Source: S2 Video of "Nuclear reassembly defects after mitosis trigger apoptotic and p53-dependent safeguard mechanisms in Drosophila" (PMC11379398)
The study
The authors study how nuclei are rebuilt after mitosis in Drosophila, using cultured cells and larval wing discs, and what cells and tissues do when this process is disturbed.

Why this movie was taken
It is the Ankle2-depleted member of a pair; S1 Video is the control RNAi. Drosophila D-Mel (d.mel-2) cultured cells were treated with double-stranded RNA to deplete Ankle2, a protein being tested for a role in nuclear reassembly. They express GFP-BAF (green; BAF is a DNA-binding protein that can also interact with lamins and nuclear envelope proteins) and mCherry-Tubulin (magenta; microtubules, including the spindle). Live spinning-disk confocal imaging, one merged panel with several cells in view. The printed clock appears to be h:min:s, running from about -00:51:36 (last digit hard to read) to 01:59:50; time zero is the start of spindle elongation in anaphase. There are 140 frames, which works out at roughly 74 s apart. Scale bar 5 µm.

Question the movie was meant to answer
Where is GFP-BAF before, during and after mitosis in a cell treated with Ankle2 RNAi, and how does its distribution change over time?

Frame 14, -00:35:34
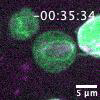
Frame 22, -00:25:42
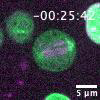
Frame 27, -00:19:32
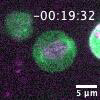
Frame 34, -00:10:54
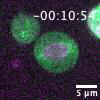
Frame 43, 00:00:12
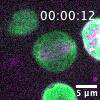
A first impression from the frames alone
A pool of BAF stays organised in mitosis and shifts from layered outlines along the spindle to crescents around the poles. Seen: after the nucleus opens, GFP-BAF spreads through the cytoplasm. Part of it stays in nested outlines beside the spindle (-00:38 to -00:33). These outlines fade as a thick cap forms at one pole and a weaker one at the other (clear at -00:28 to -00:23). Looser crescents then persist to anaphase. Established: fly cells keep layered membranes around the spindle, and BAF can bind LEM-domain membrane proteins and lamin as well as DNA. Inference: without Ankle2, BAF may lose DNA but stay on membrane remnants that motors gather at the poles. My notes on the control cell record no such caps. That would make this an Ankle2-linked defect present before mitotic exit, not only a failed return afterwards. Expression level and focal plane could also explain the difference.

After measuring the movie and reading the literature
BAF lingers around fly spindle poles during mitosis
In one fly cell treated to deplete Ankle2, part of the DNA-binding protein BAF stayed in a shell around the spindle as the nucleus opened and then sat as caps beyond both spindle poles until anaphase; the one control cell measured had fainter caps, so a link to Ankle2 is untested.

What decides the Ankle2 question could not be run: there is no membrane marker, no soluble GFP, and only one filmed GFP-BAF cell per condition. The claims below are limited accordingly.

When a fly cell enters mitosis its nuclear envelope opens and BAF leaves DNA. The source paper describes BAF in control cells as dispersed in the cytoplasm at entry, and places the Ankle2 defect at mitotic exit. In the one Ankle2 RNAi cell filmed, part of the BAF is not dispersed. As the rim opens, GFP-BAF forms a closed oval around the spindle, seen as two ridges at frames 14-16 and almost gone by frames 18-20. Separate nested layers are not resolved. From then until anaphase BAF lies in two caps beyond the spindle ends, 1.78 and 1.46 times the equatorial cytoplasm. The stronger cap persists in 17 frames without the saturated neighbour, so glare is not the cause, and both caps lie outside the tubulin peaks. Signal is steady and the sampled cap pixels are not clipped.

What the caps are is inferred. S2 cells carry ER stacks near the poles or equator at metaphase, and fly embryos keep BAF on the spindle envelope in normal mitosis, so a known membrane pool is the simplest reading.

Whether Ankle2 matters is uncertain, and several results speak against it. The control cell has faint caps too, 1.20 and 1.10, so any difference is of degree. Lamin-GFP forms polar patches in one Ankle2 RNAi cell, 1.46 and 1.70, but its control gives about 1.30 and 1.44 from a single usable equatorial sector; the values nearly touch. In S1B Fig an Ankle2 RNAi cell has thick Lamin around the spindle, but I see no distinct BAF caps in its merge, where green stands out inside the spindle. Cells with non-phosphorylatable BAF show broad polar Lamin under control RNAi. Published spermatocyte Lam is lower around the poles at metaphase I.

The paper shows the caps in Fig 1E at -1.2 min and T0 without comment and quantifies BAF only after T0. Nearest published work is the same laboratory's 2025 paper on BAF at the embryonic spindle envelope. What is left as new is polar BAF in a cultured cell before anaphase, and a possible rise on Ankle2 depletion.

The observation stands in one cell; the membrane reading is likely and ordinary; an early Ankle2 defect is a lead. The deciding measurement is pole/equator GFP-BAF at -3 min in the 15 control and 12 RNAi cells already filmed for Fig 1F, with an ER marker and soluble GFP in new cells.

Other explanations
1. Cell-to-cell variation in expression, focal plane or membrane amount explains the RNAi/control difference: about 65%. For: one cell per condition, single plane, Lamin ranges nearly touch. Against: both marker pairs go the same way.
2. Soluble GFP shaped by exclusion from spindle and organelles: about 15%. For: round dark organelles in the S1B cell. Against: an early closed bright oval and a pole/equator ratio of 1.8 outside the spindle are hard to make by exclusion. Untested.
3. Glare from the saturated neighbour: under 3%; cap is stronger in the 17 frames without it.
4. Tubulin bleed or codec colour leakage: under 5% in the main movie because the peaks are separate; it does add to the fibres and the left pole in the control.
5. Damage from an earlier abnormal division: about 10%; the cell starts with a notched nucleus, though with a normal rim (given frames). Untested.

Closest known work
Nearest: PMC11835388 (same laboratory, 2025; passages read): RFP-BAF on nuclear/spindle envelope in early mitosis in embryos, with retention on the lateral spindle envelope quantified after anaphase for Ankle2 variants; Ankle2 and Vap33 around the presumed spindle in D-Mel metaphase. Same: BAF on mitotic membranes. Differs: embryos, lateral envelope, after anaphase. Left as new: polar caps of BAF in a cultured cell before anaphase, and their possible increase on Ankle2 depletion (n=1 each).
PMC10353892 (passages read): RFP-BAF on spindle envelope until anaphase with a larger cytoplasmic fraction; no Ankle2 depletion.
PMC6003134 (passages read): S2 ER stacks at poles and/or equator, lamin meshwork until late prometaphase; no BAF. It reports no clear lamin-enriched structure around metaphase chromosomes.
PMC5004606 (passages read): Lam on the spindle envelope and astral membrane in spermatocytes, though less around the poles at metaphase I; no BAF.
PMC7438335 (passages read): mitotic BAF mostly free in cytoplasm, some centromeric.
PMC6713755, PMC4554919 (search openings only): ER gathers at poles; in spermatocytes dynein was not needed.

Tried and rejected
Neighbour glare, overall signal loss and repeated frames, and tubulin bleed in the main movie do not explain the caps. The reader's statement that the control has no caps is rejected: faint ones are present. 'Motors gather the remnants' is not testable here. A clean two-sided equator for S3 could not be measured because of a bright neighbour, so its ratio is provisional.

